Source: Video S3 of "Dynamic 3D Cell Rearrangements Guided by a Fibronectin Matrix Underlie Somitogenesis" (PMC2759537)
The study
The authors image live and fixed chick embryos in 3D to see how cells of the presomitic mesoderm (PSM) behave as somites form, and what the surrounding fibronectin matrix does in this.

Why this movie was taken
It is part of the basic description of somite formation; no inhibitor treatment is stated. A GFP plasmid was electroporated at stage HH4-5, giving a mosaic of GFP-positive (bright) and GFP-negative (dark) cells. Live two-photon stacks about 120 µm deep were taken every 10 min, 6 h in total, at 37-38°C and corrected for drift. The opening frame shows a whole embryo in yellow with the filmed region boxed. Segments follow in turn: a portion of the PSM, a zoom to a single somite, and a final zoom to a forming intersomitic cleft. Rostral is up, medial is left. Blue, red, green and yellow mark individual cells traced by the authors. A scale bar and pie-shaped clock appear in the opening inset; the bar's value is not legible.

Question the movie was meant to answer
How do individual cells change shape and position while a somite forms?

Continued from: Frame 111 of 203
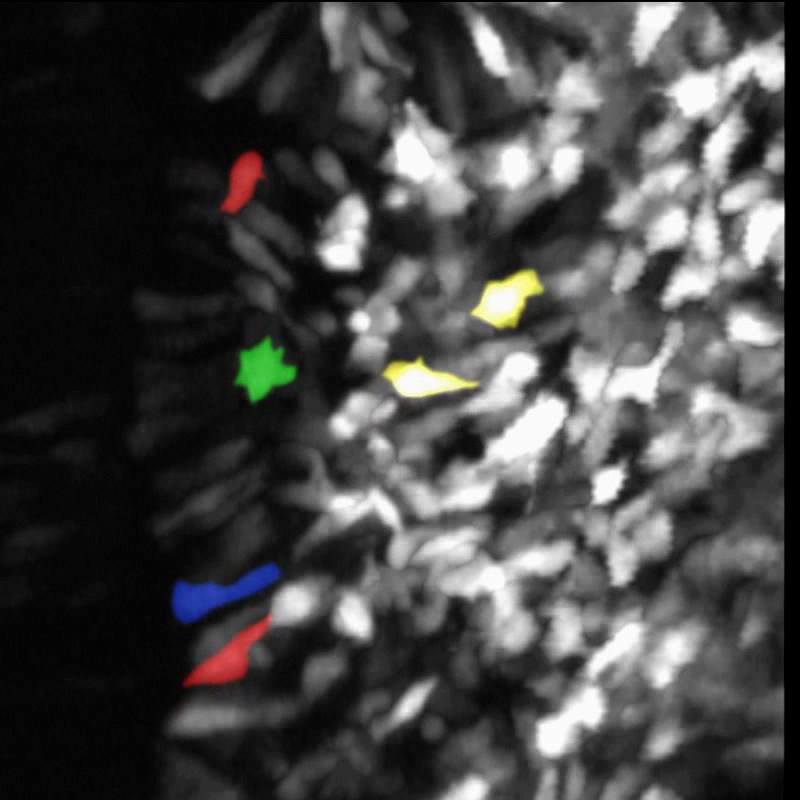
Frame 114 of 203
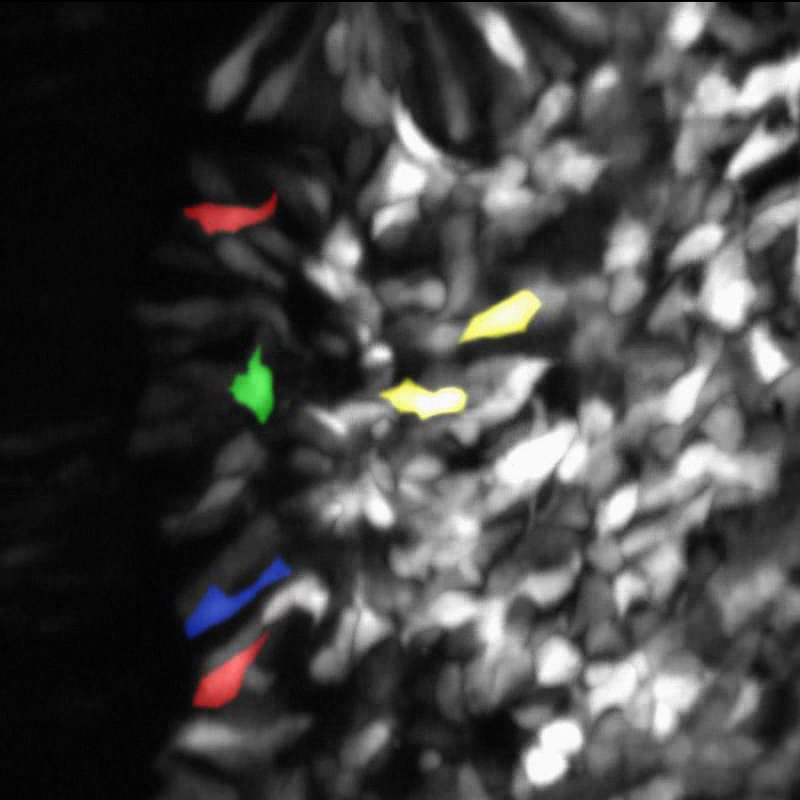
Joining the rosette's edge can be quick and involve reorientation: over 30 min, the rostral accreting cell stays short at first, then swings from nearly rostrocaudal to mediolateral and lengthens to about 22 µm. Its outer end now reaches the medial edge and its thin inner end points into the tissue. It may have been held back until it gained a basal foothold, though matrix contact is not visible. In fixed chick embryos too, the rostral side of a newly forming somite is still incomplete after its clefts have formed [PMC9266262].

The egressing cell trades its star of short protrusions for a narrower body stretched rostrocaudally, across the medial spindles, so it has still not inserted. The lateral condensing cell smooths into a wedge whose tapered end faces inward, while its inner partner's lateral process blunts without a clear outward move. The elongating cell gains a little length and tilts toward the centre. The caudal accreting cell's inner process thins and then shortens slightly, so its apical contacts are perhaps not yet stable.

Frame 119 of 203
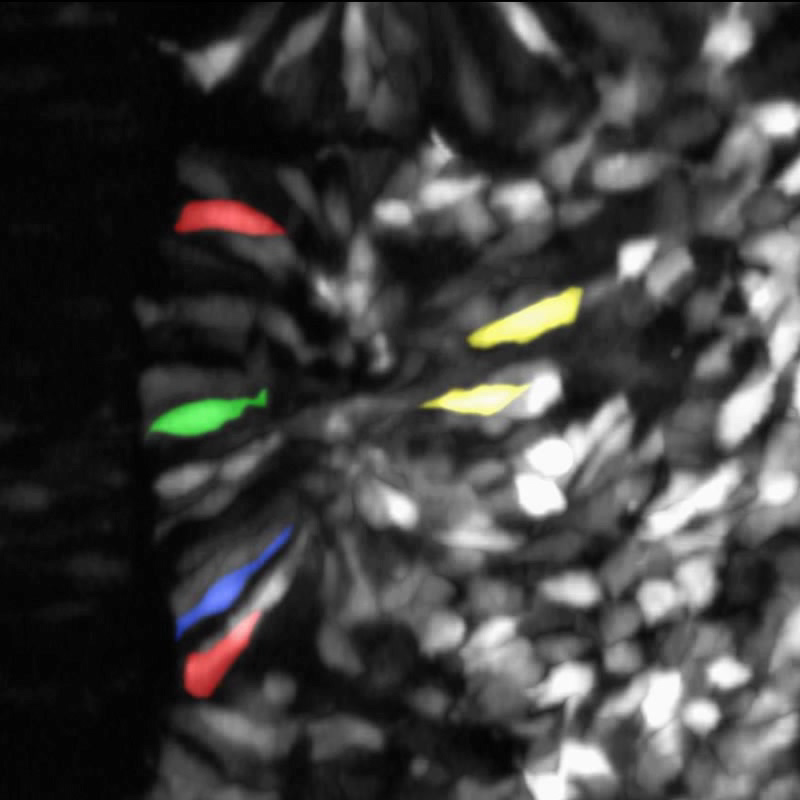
The egressing cell finally inserts into the medial epithelium, and quickly: within about 30 min, near 200-230 min of the recording, it sends a process outward between the medial spindles, its body follows by about 12 µm, and its outer end reaches the edge beside the neural tube. It keeps a forked, then thin, inner process. This supports late entry into an already polarized layer, probably led by a basal process seeking matrix, while the inner end keeps apical contacts.

The rest of the rosette tightens around a shared centre. The elongating cell slims into a long spindle, and the rostral accreting cell lengthens as its inner end begins to swing caudally. The caudal accreting cell's traced outline lengthens and then shortens, but a brighter neighbour slides over its inner part, so the state of its apical end is unclear.

Laterally, the inner partner shifts outward and tapers inward, while the condensing cell lengthens mainly at its outer end, without clear inward movement. Nearby, an unmarked bright cell rounds up and splits in two, almost certainly a division, so proliferation continues while the somite epithelializes.

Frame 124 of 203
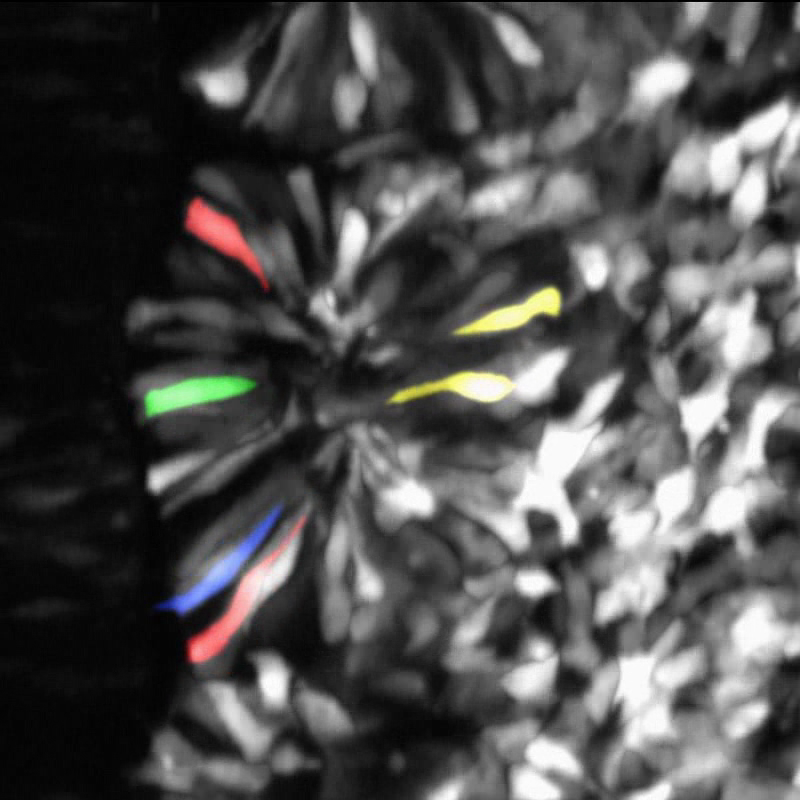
The rosette closes around a shared centre as its remaining edge cells turn radial, over 50 min, to 290 min of the recording. The rostral accreting cell keeps its outer end near the medial edge while its inner end swings caudally, turning by about 35-40°, so it pivots into the fan. The caudal accreting cell's traced outline stretches to about 40 µm, but a brighter slender neighbour overlaps it and the trace may have passed from one to the other, so growth of its inner process is not certain. Neighbours along both borders also lengthen into spokes.

The egressing cell loses its thin inner process and becomes a smooth wedge with a broad base at the edge, so its insertion holds. The elongating cell gains little net length.

Laterally, the condensing cell now shifts slightly inward, and both it and its inner partner become bottle-shaped. The partner's inner tip advances about as far as its body, while the body narrows behind it. The recently divided bright cells lose their roundness within about 20-30 min and send out forked protrusions, so they resume mesenchymal behaviour without joining the rosette yet.

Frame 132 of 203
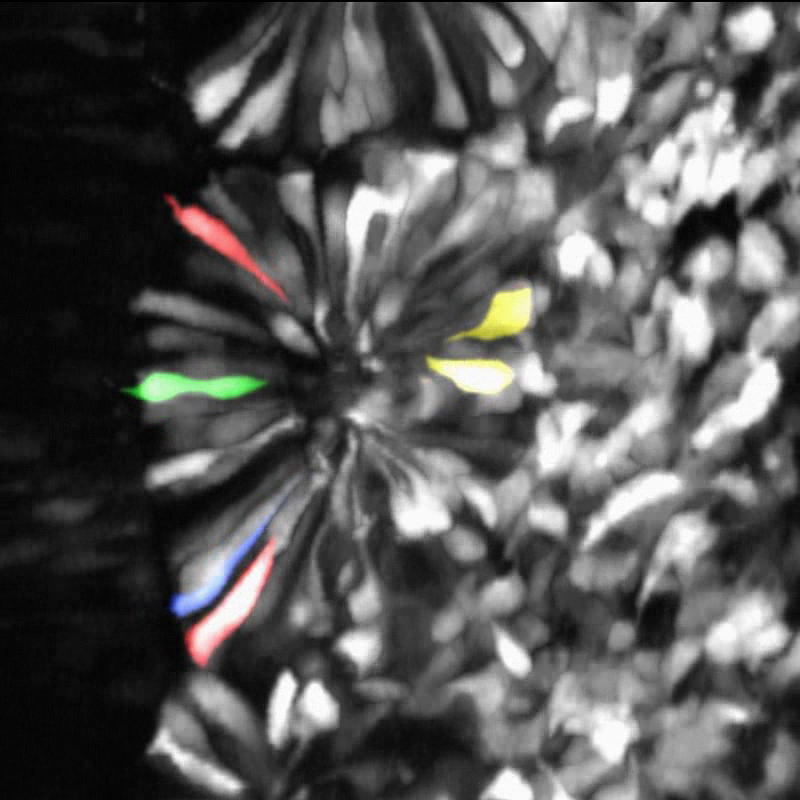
The somite's epithelium fills in laterally over the last 70 min of the six-hour recording and then a jump to a volume probably a few tens of minutes later. The lateral condensing cell moves its outer end inward and broadens into a flat-based wedge, while its tapered tip reaches inward briefly and ends about where it began. Its inner partner withdraws its inner process, rounds up, then extends a shorter process without visibly dividing. The partner's earlier extension was therefore not a stable apical attachment. The outer ends of the two cells are now closer to level, like neighbours in a forming layer, and rostrolateral cells have also lengthened into spokes. Caudolateral cells stay less ordered.

Medially, the fan holds its place while individual cells keep remodelling. The egressing cell remains inserted and gains a fine outer process. The elongating cell shows one near 360 min that is gone in the last view, and the rostral accreting cell has one there. These basal protrusions probably explore matrix at the edge. The caudal accreting cell's trace thickens and loses its slender inner tip, though the bright neighbour still makes its outline uncertain. Joining the epithelium evidently does not fix a cell's shape.

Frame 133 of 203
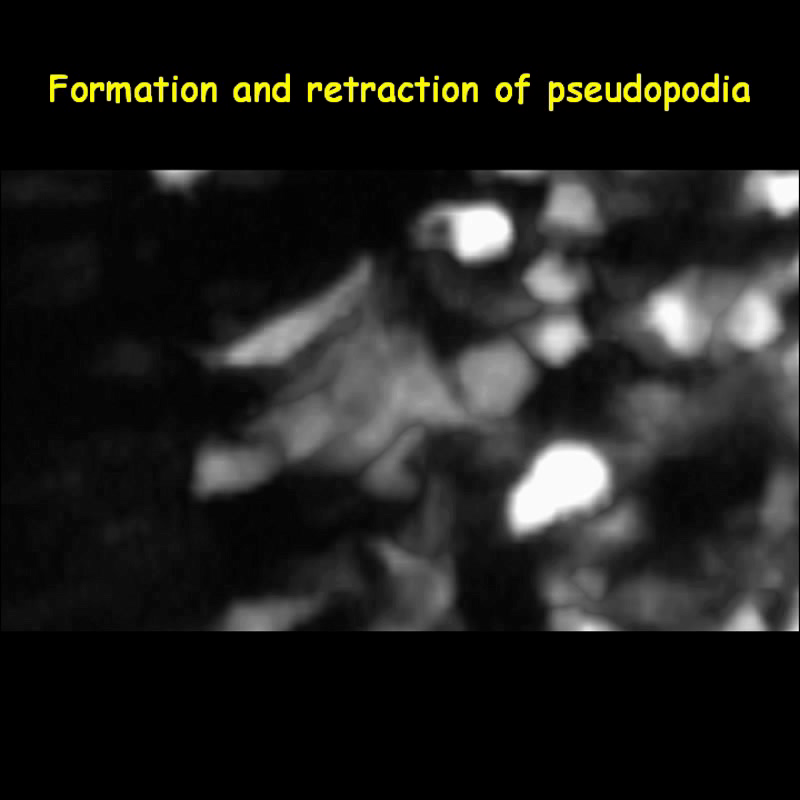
The tissue has not developed across this cut. The recording returns to its start, now in a close view of the rostral edge of the somite just traced, where the authors' caption announces pseudopodia forming and retracting. The loss of the finished rosette is therefore a rewind, not a breakdown of epithelium.

Here the cells are only partway through epithelialization. Beside the neural tube, one cell is already a slender spindle, its inner end tilted rostrally and a faint point at its outer end. Its medial neighbour just caudally, short and blunt, is the cell traced earlier as the rostral accreting cell. Deeper cells are rounded or polygonal, some with small pointed corners. This again fits a medial lead. No continuous cleft yet separates the spindle from the blunt cell; the dark areas around them could be unlabelled cells or spaces.

The pointed ends could be pseudopodia, probably testing neighbours or fibronectin, but one time point cannot show them extending or withdrawing.

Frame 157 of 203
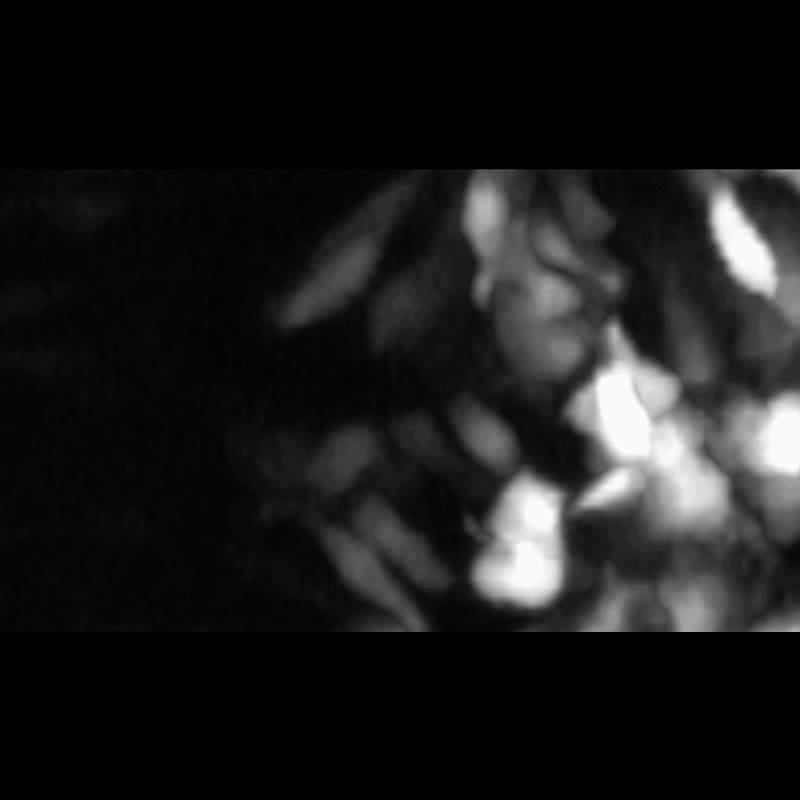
The mesoderm is splitting into two somites here, and the split goes through a group of cells that at first looked continuous. Over the first 150 min of the recording, a gap opens among the medial cells and extends laterally. Rostral spindles keep pointing their inner ends rostrally, while cells caudal to the gap become spindles tilted caudally, so the two sides now converge on different centres. The short, blunt cell, the traced rostral accreting cell, is left on the caudal side, so its somite's rostral border forms just in front of it. Adhesion has probably been reorganised across the gap, with fibronectin filling it, but neither is labelled, and unlabelled cells or a focal shift could exaggerate its width.

Separation is still incomplete laterally, where bright cells crowd the gap's inner end, now elongated and pointed. A smooth bright cell becomes ragged, then two-lobed, with short projections that come and go; this fits active pseudopodia, though the lobes could also be two daughters or overlapping cells.

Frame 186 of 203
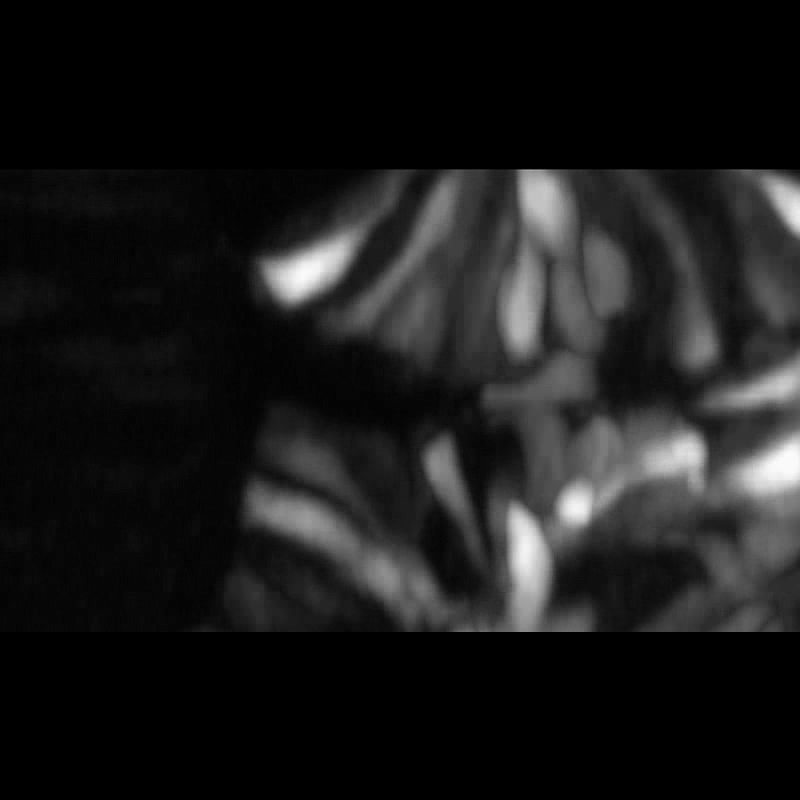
The cleft becomes a boundary between two epithelia over the next two hours, from 150 to 270 min of the recording; pauses where the authors circle a cell add no time. Rostral cells lengthen into closely packed spokes whose blunt outer ends line it, while caudal cells slim into wedges and spindles converging on their own centre. A bright cell jutting into the lateral part of the gap narrows to a point, then disappears from it. It was probably drawn into the caudal somite, though it may have left the plane.

Separation is still not clean: late on, a rounded cell at the rostral somite's border flattens along the cleft and sends a process medially, perhaps spreading on matrix.

At the rostral somite's medial corner, the authors circle a thin process extending caudally from a spindle's outer end near 230 min. It disappears by the next time point, and another then points rostromedially for about 20 min before going too. The basal end thus keeps probing, probably for fibronectin, while the cell body stays radial.

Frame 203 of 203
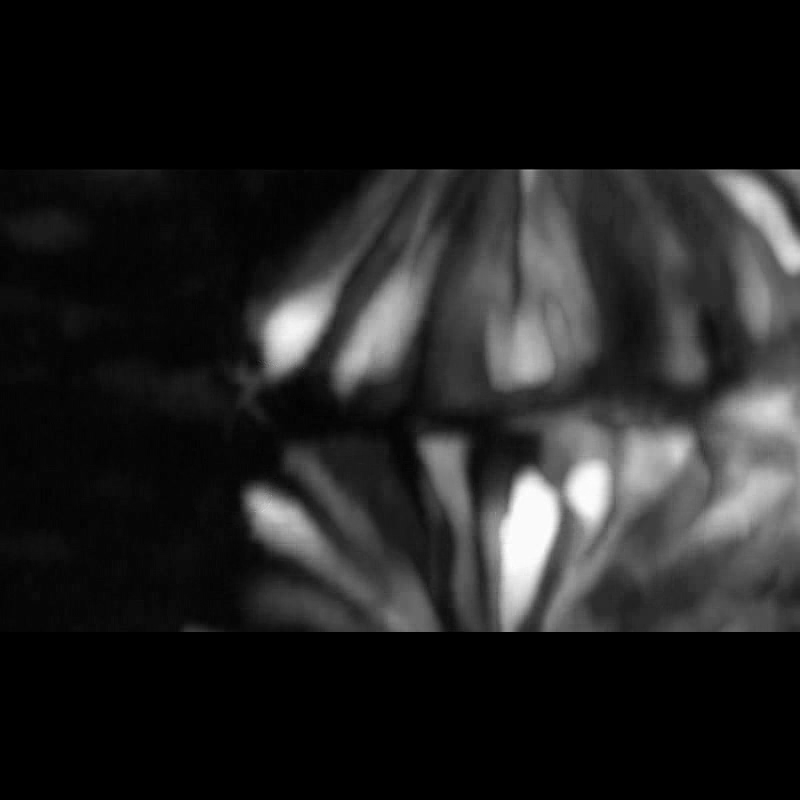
The boundary matures into a narrow, nearly straight cleft between two epithelia in the last 90 min of the recording, so separating the somites does not require an ever-widening gap. Near its medial end the cleft narrows from roughly 11-16 to 5-6 µm. Most of this comes from the rostral cells, whose outer ends advance caudally by about 6-8 µm and broaden, while the caudal front moves less than 2 µm; one rostral cell changes from a tapered tip to a flat base. Caudal cells also broaden at the cleft, with inner ends still converging on their own centre. In other work, fibronectin is assembled in the cleft as the cells rostral to it epithelialize [PMC9266262], so these bases are probably settling on shared matrix, which is unlabelled.

The cell spread along the cleft thins to a faint sliver lying over a caudal wedge cell that was already there. It may be joining the caudal somite or leaving the plane; overlap hides which. Nearby, a bright caudal cell swells at its outer end and briefly touches its lateral neighbour.

Thin basal processes now appear at the medial corners of both somites. The rostral one becomes branched while the caudal one fades. Probing therefore continues on both sides after the cells turn radial: the epithelium keeps its order while its basal edges stay dynamic.

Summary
Chick PSM turns into somites as mesenchymal cells elongate, converge on shared centres and separate at clefts. From other work, a clock and gradient place the boundaries, N-cadherin gathers apical ends and binding to fibronectin is needed for cells to polarize [PMC9266262]; none of these is labelled here. Over 360 min (frames 20-56), order swept caudally. The second somite became a nearly complete rosette by 220 min, and a fourth block formed a medial half-rosette by 360 min. The later segments replay the same six hours in closer view.

In the single-somite view (frames 95-131, 0-360 min, with frame 132 probably a little later), short, irregular cells polarized first beside the neural tube, then at the rostral and caudal edges. The rosette closed around a common centre by about 290 min (frame 124), and lateral cells filled in afterwards. In the final zoom, on that somite's rostral border (frames 133-203, 0-360 min), a cleft opened through a seemingly continuous group of cells by 150 min. It narrowed from roughly 11-16 µm at 270 min to 5-6 µm by 350 min, near its medial end, leaving a nearly straight boundary between two epithelia, while thin basal processes kept appearing.

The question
Cells reach the rosette by several routes, set partly by starting position. One medial cell mainly lengthened in place, from about 13 to 35-40 µm. An inner cell egressed outward into the medial layer (frames 115-118). Edge cells accreted: the rostral one moved inward, returned its outer end to the edge and pivoted into the fan by 290 min, while the caudal one lengthened and tilted, though a bright neighbour makes its later outline uncertain. Two lateral cells shifted closer to a common layer (frames 95-132). Cells along the cleft became wedges and spindles facing different centres (frames 133-203). The movie answers clearly for the shapes and positions of most traced cells. It answers only partly overall, because few cells are traced, unlabelled neighbours are hidden, and forces, adhesion and matrix are not shown.

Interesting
1. Medial cells polarize before lateral ones, on both sides of the embryo. Fixed chick PSM shows the same order, with dorsal cells earlier still [PMC9919497]. The neural tube may supply a cue; more fibronectin medially is a weaker explanation, because the authors describe the nascent somite's medial wall as less well covered. I am fairly sure of the order, though overlapping lateral cells may exaggerate it, and unsure of the cause. Separating PSM from neural tube, with fibronectin imaged live, would test this.

2. The egressing cell waited for about 200 min, then inserted within about 30 min, outer process first (frames 115-118). Basal matrix contact may trigger entry into a polarized layer. I am confident of the insertion, but it is one cell. Mosaic integrin knockdown with membrane-GFP and faster imaging would test it.

3. The cleft narrowed from one side: rostral bases advanced about 6-8 µm while the caudal front moved less than 2 µm (frames 186-203). The rostral somite may settle onto matrix assembled as its own cells epithelialize, as other work describes [PMC9266262]. I am fairly confident of the movement at the medial end, but it is one cleft in one plane. Imaging labelled fibronectin and both cell fronts together, with matrix assembly blocked on one side, would test this.

